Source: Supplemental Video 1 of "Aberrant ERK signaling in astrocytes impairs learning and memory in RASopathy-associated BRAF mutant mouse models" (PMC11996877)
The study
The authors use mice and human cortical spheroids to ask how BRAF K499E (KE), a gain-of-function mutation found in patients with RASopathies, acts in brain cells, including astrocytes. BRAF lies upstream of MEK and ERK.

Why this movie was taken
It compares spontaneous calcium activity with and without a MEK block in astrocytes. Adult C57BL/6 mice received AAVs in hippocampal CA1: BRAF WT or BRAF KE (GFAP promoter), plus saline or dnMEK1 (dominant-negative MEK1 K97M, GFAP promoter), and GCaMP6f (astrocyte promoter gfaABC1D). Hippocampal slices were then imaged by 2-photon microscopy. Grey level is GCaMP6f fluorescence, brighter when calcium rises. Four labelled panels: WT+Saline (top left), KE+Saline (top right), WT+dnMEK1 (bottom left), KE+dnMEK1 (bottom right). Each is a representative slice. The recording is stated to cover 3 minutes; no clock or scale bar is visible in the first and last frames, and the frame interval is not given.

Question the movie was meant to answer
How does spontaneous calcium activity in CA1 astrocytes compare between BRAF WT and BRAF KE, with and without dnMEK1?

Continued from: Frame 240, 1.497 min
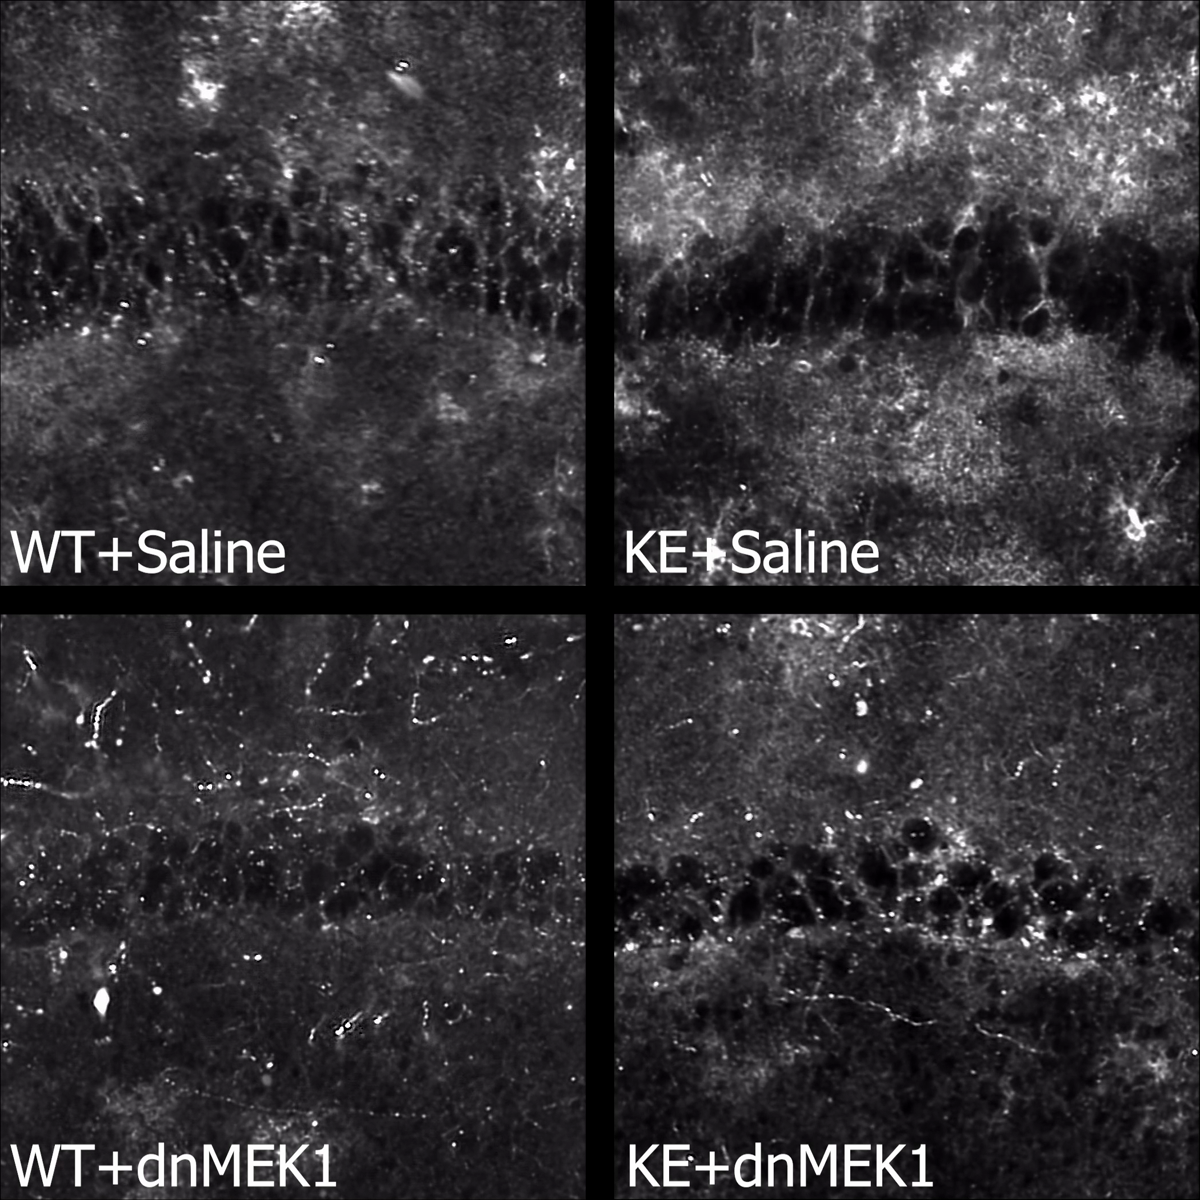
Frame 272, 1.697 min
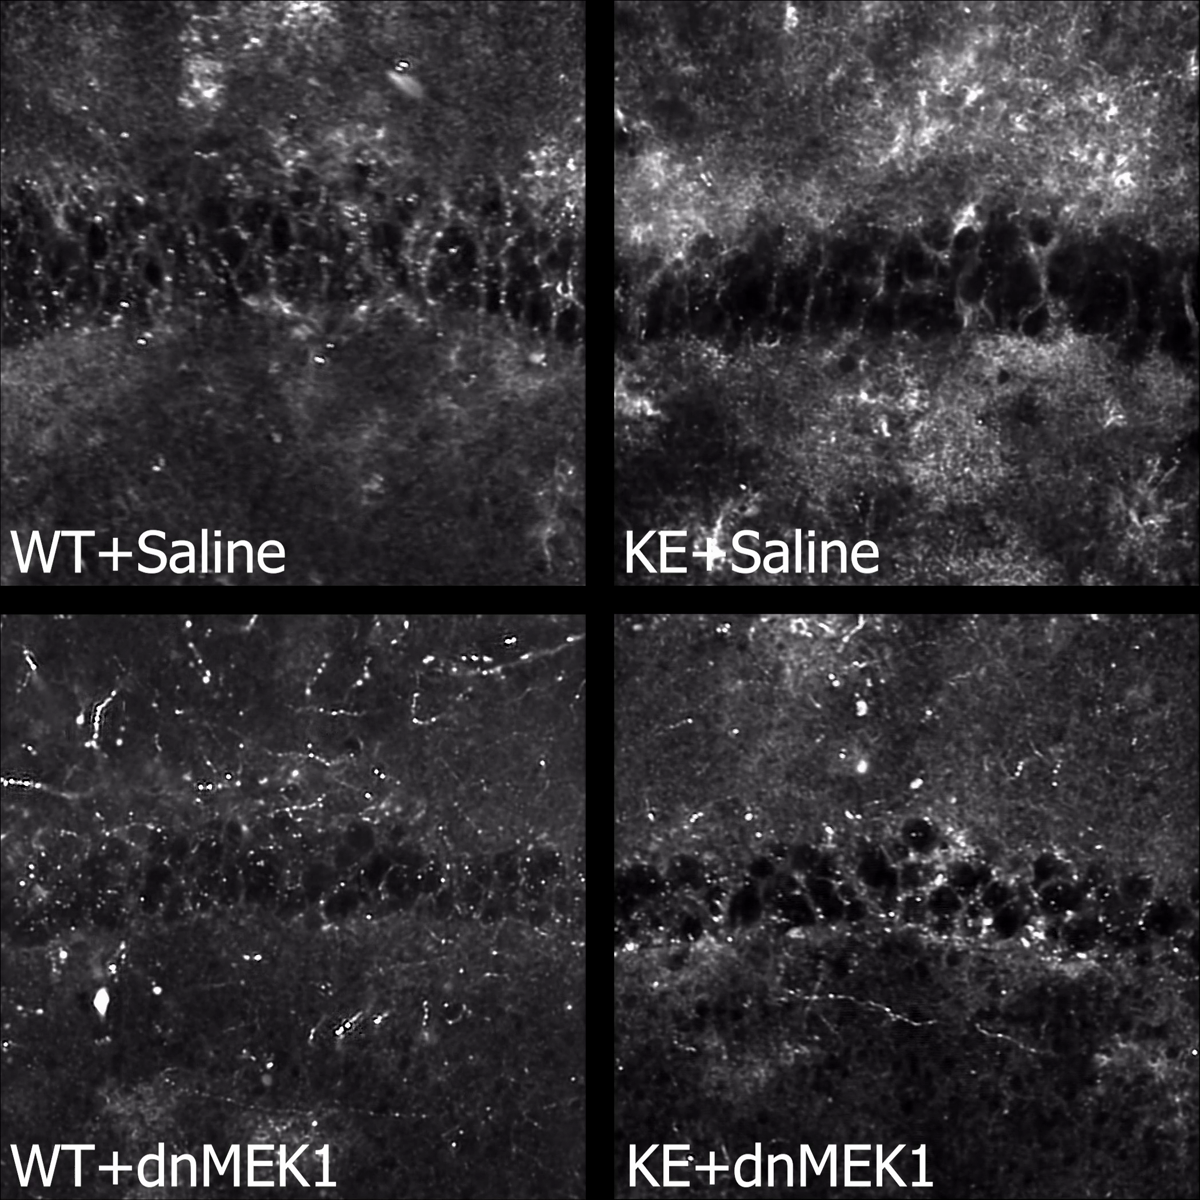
KE+Saline astrocytes end another cycle at the deep ring-centred site. The centre stays high for roughly six to eight more seconds, then drains over the next few, leaving fainter branches. The previous event there ended the same way, so centre and branches probably differ in release or clearance. Other domains follow their own timing: a compact site at the slice's edge flares early and subsides, while the short process between neurons dims as one at the layer's border brightens and stays up. A branched cluster beside the speckled patch lights up only in the last few seconds. No front joins these sites, which still favours local sources.

WT+Saline astrocytes lose signal in deep neuropil clusters on both sides, while processes along both layer borders gradually brighten.

In WT+dnMEK1, a thin beaded fibre away from the layer brightens late. Its axon-like form suggests neuronal calcium, so I would not count it as astrocyte activity. In KE+dnMEK1, activity stays within the patch at the slice's edge: the spot that fired first keeps declining slowly while another, at the far side of the patch, rises late.

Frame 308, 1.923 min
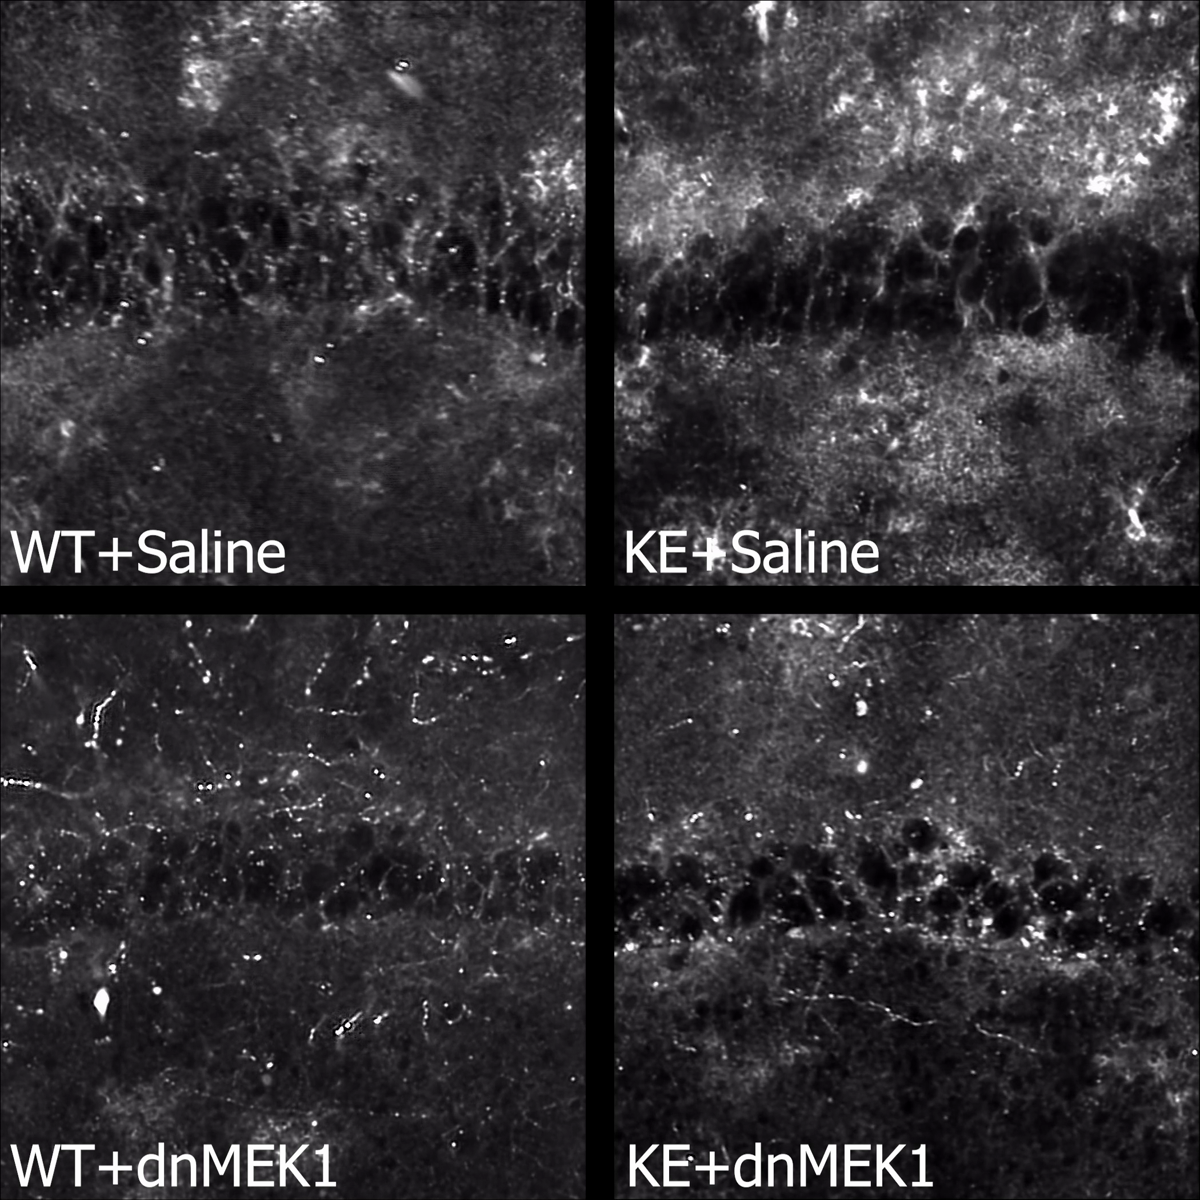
KE+Saline astrocytes enter an unusually active round, with calcium rising at many sites within about seven seconds. Across the pyramidal layer from the speckled patch, a compact spot and one at the layer's border brighten first. Patches farther along that neuropil follow and are brightest at the end. No continuous front joins them, but the clustering could reflect a shared input, such as transmitter release, or chance overlap of local sources.

The deep ring-centred site also fires again, rising over about four seconds from faint branches and stem to a bright, hooked core. Its interval is now about 25 seconds, the longest so far, so the cycle persists but is not strictly timed. Meanwhile, two clusters on that side clear early.

WT+Saline astrocytes again show smaller shifts: a deep process fades, one stretch of layer-border process dims as another brightens, and a cluster at the opposite border flares.

In WT+dnMEK1, the axon-like fibre fades within seconds, the deep spongy patch flares briefly, and a process between neurons brightens. In KE+dnMEK1, a small patch beside the neurons rises slowly over about ten seconds and stays up, a second active territory in this otherwise quiet slice.

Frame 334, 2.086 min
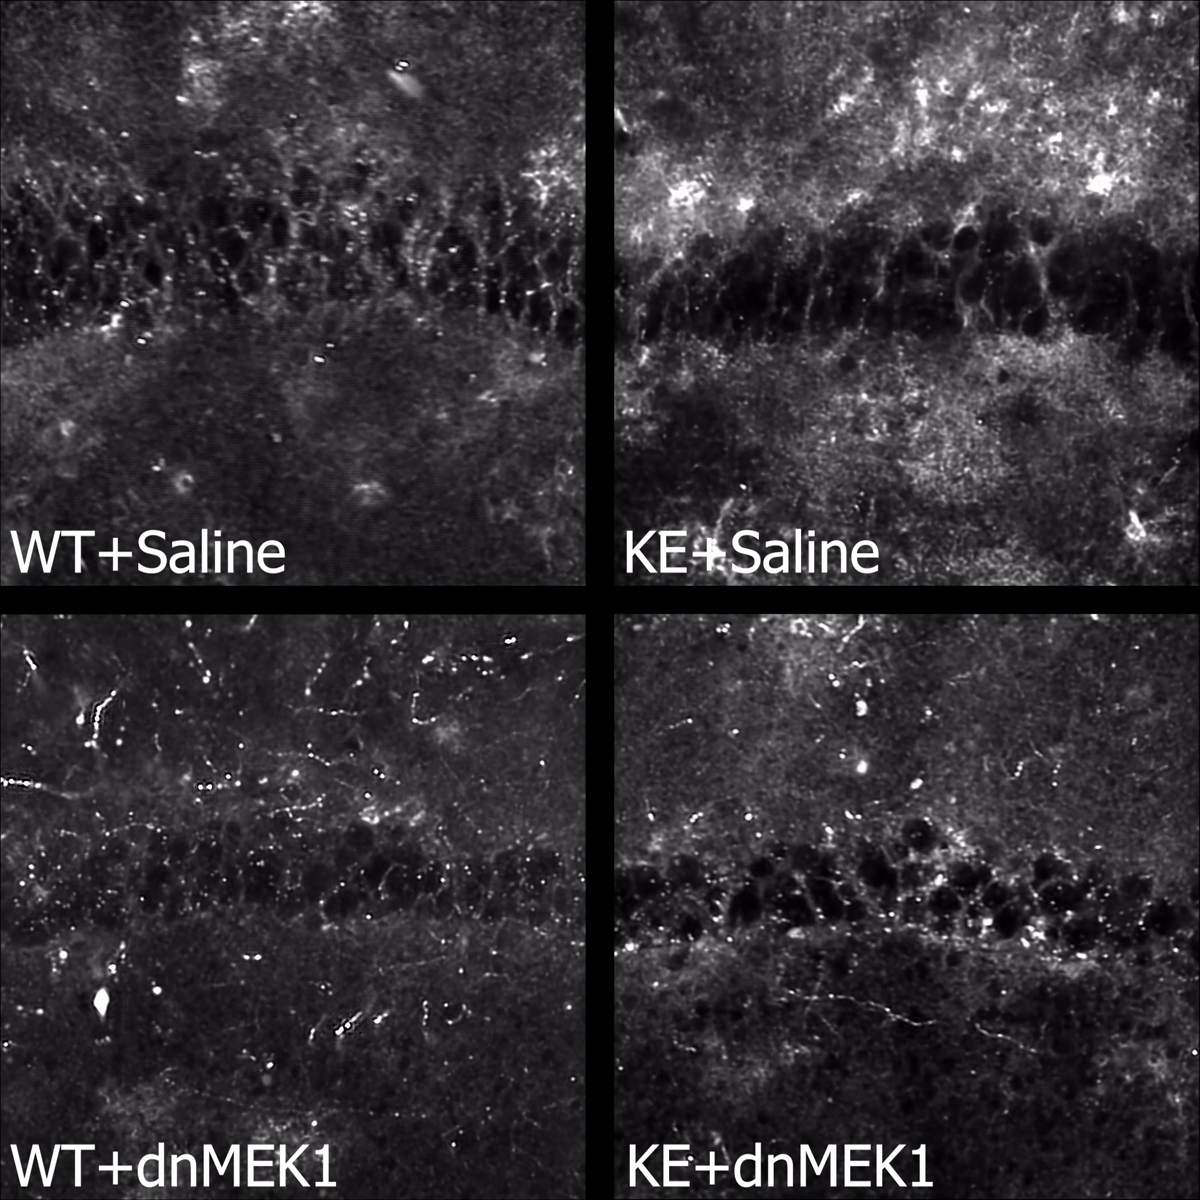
KE+Saline astrocytes are winding down their busy round while calcium rises in a new place. Across the pyramidal layer from the speckled patch, the large cluster toward the slice's edge and a deep process lose signal over several seconds, although the compact spot near the layer stays high. Farther along that border, a cluster rises over the first five seconds, and a neighbouring compact spot follows about six seconds behind it. This order could mean spread between linked branches, or separate domains. The deep ring-centred site peaks with radiating branches, then weakens, its core still bright as the branches fade. Earlier events there left branches or stem outlasting the core, so the difference in clearance is not fixed.

WT+Saline astrocytes stay active: a border cluster flares and partly subsides, and two deep neuropil sites rise as another border process fades.

In WT+dnMEK1, a branched cluster beside the neurons brightens late, probably another residual astrocyte transient, and a diffuse patch deeper in the neuropil rises with it. In KE+dnMEK1, the patch beside the neurons stays raised, while a spot in the edge patch fades.

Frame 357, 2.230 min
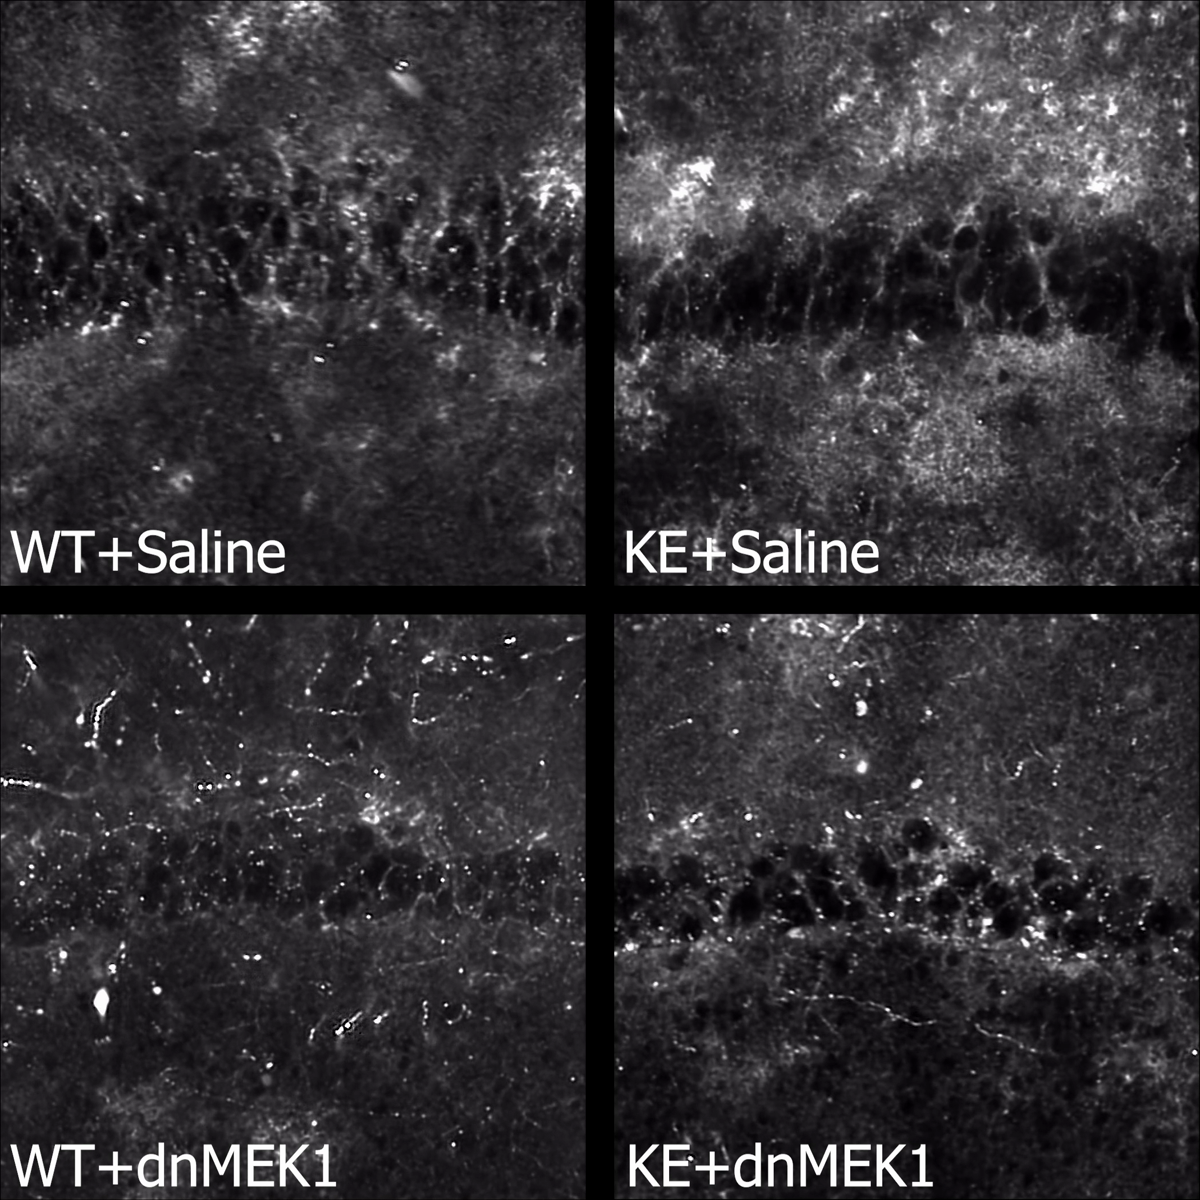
KE+Saline astrocytes are clearing calcium from most of their recent sites, while one border cluster grows. The deep ring-centred site drains to near background within about six seconds, completing another cycle. Across the pyramidal layer, both compact spots near the border weaken. In the cluster beside one of them, a second domain just farther from the neurons rises within about three seconds, while the original core stays up. Calcium or IP3 spreading between linked branches could recruit it, although neighbouring domains firing in turn could look the same. The far patch that joined earlier rounds beside these neurons stays dark, so any such spread is not obligatory. It stays local, with still no network wave.

WT+Saline astrocytes show similar local spread: a deep neuropil patch rises and extends into a branch within about three seconds, then fades over the next few. A border cluster brightens and broadens, and small sites across the layer rise late.

In WT+dnMEK1, the branched cluster beside the neurons stays raised, a slow residual transient, and the deep diffuse patch fades. In KE+dnMEK1, calcium rises clearly in a second spot of the patch beside the neurons as the first declines, so this small territory is passing or repeating activity under the MEK block.

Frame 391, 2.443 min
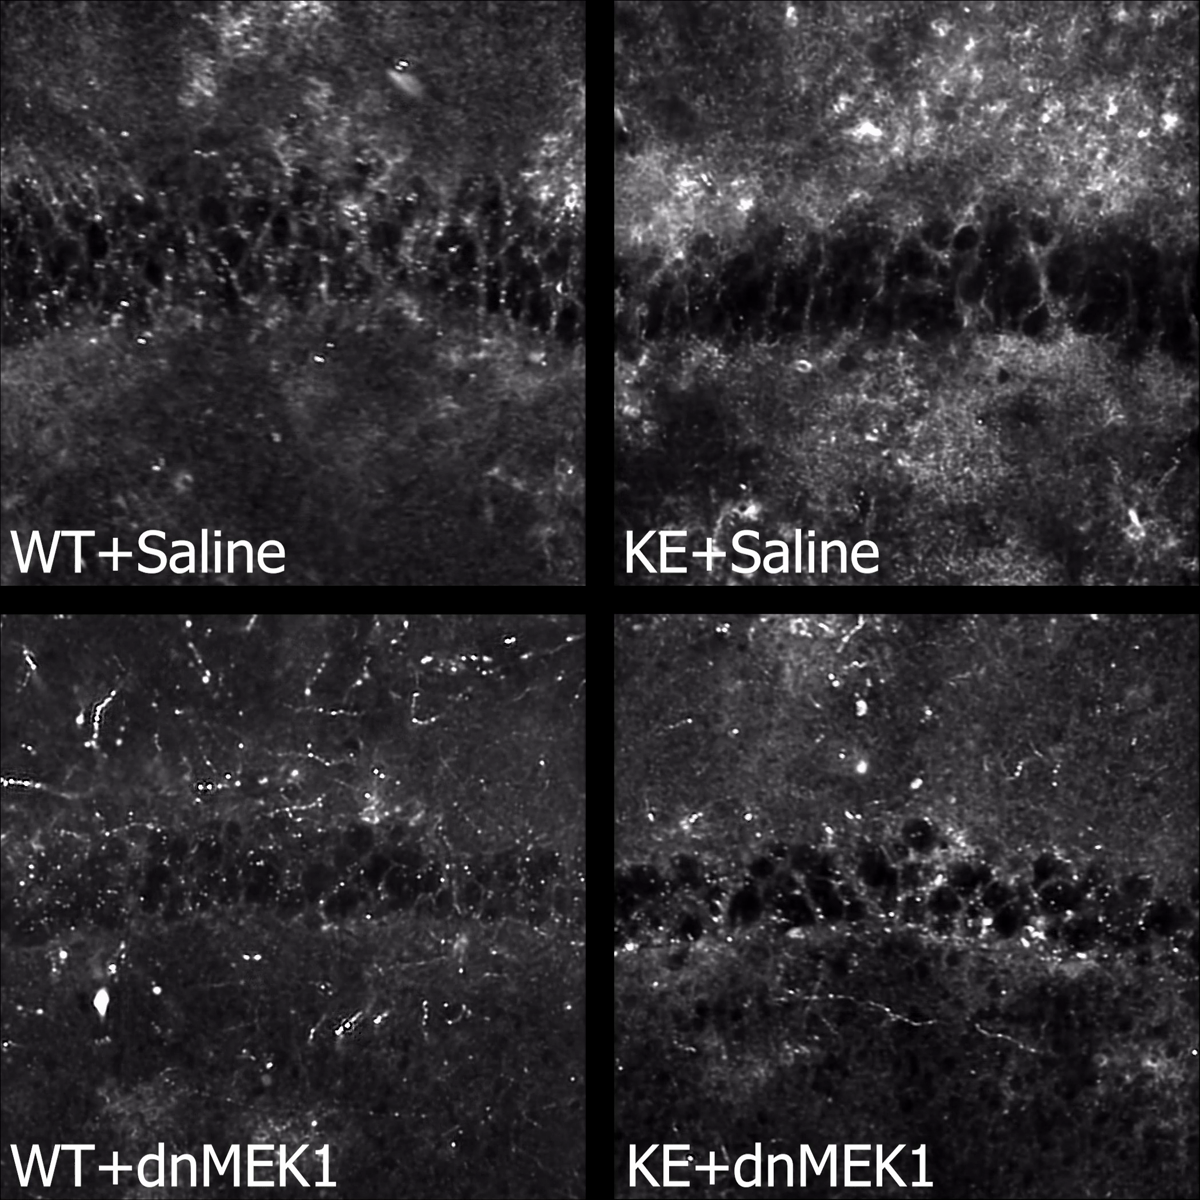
KE+Saline astrocytes clear one domain and switch on several others. The outer part of the border cluster, recruited last, fades within about six seconds. Across the layer, the ring-centred structure deep in the neuropil flares roughly six seconds in and is still raised, though weakening, at the end. It has fired again after about 26 seconds, as slowly as in its last cycle. A compact site on the opposite side rises at about the same time and stays high, followed by a deep cluster near the slice's edge and a small ring beside the neurons. Their separation again favours local sources.

WT+Saline astrocytes also complete local transients. The border cluster stays bright for several seconds and then subsides, a smaller one across the layer rises and falls, and a process along the layer dims.

In WT+dnMEK1, the branched cluster declines in part, while a process just behind it and another site along the layer rise and fall. In KE+dnMEK1, the patch beside the neurons peaks within a few seconds and then stays raised, a slow transient lasting over ten seconds, and the patch at the slice's edge brightens late. Activity there remains sparse but is clearly present.

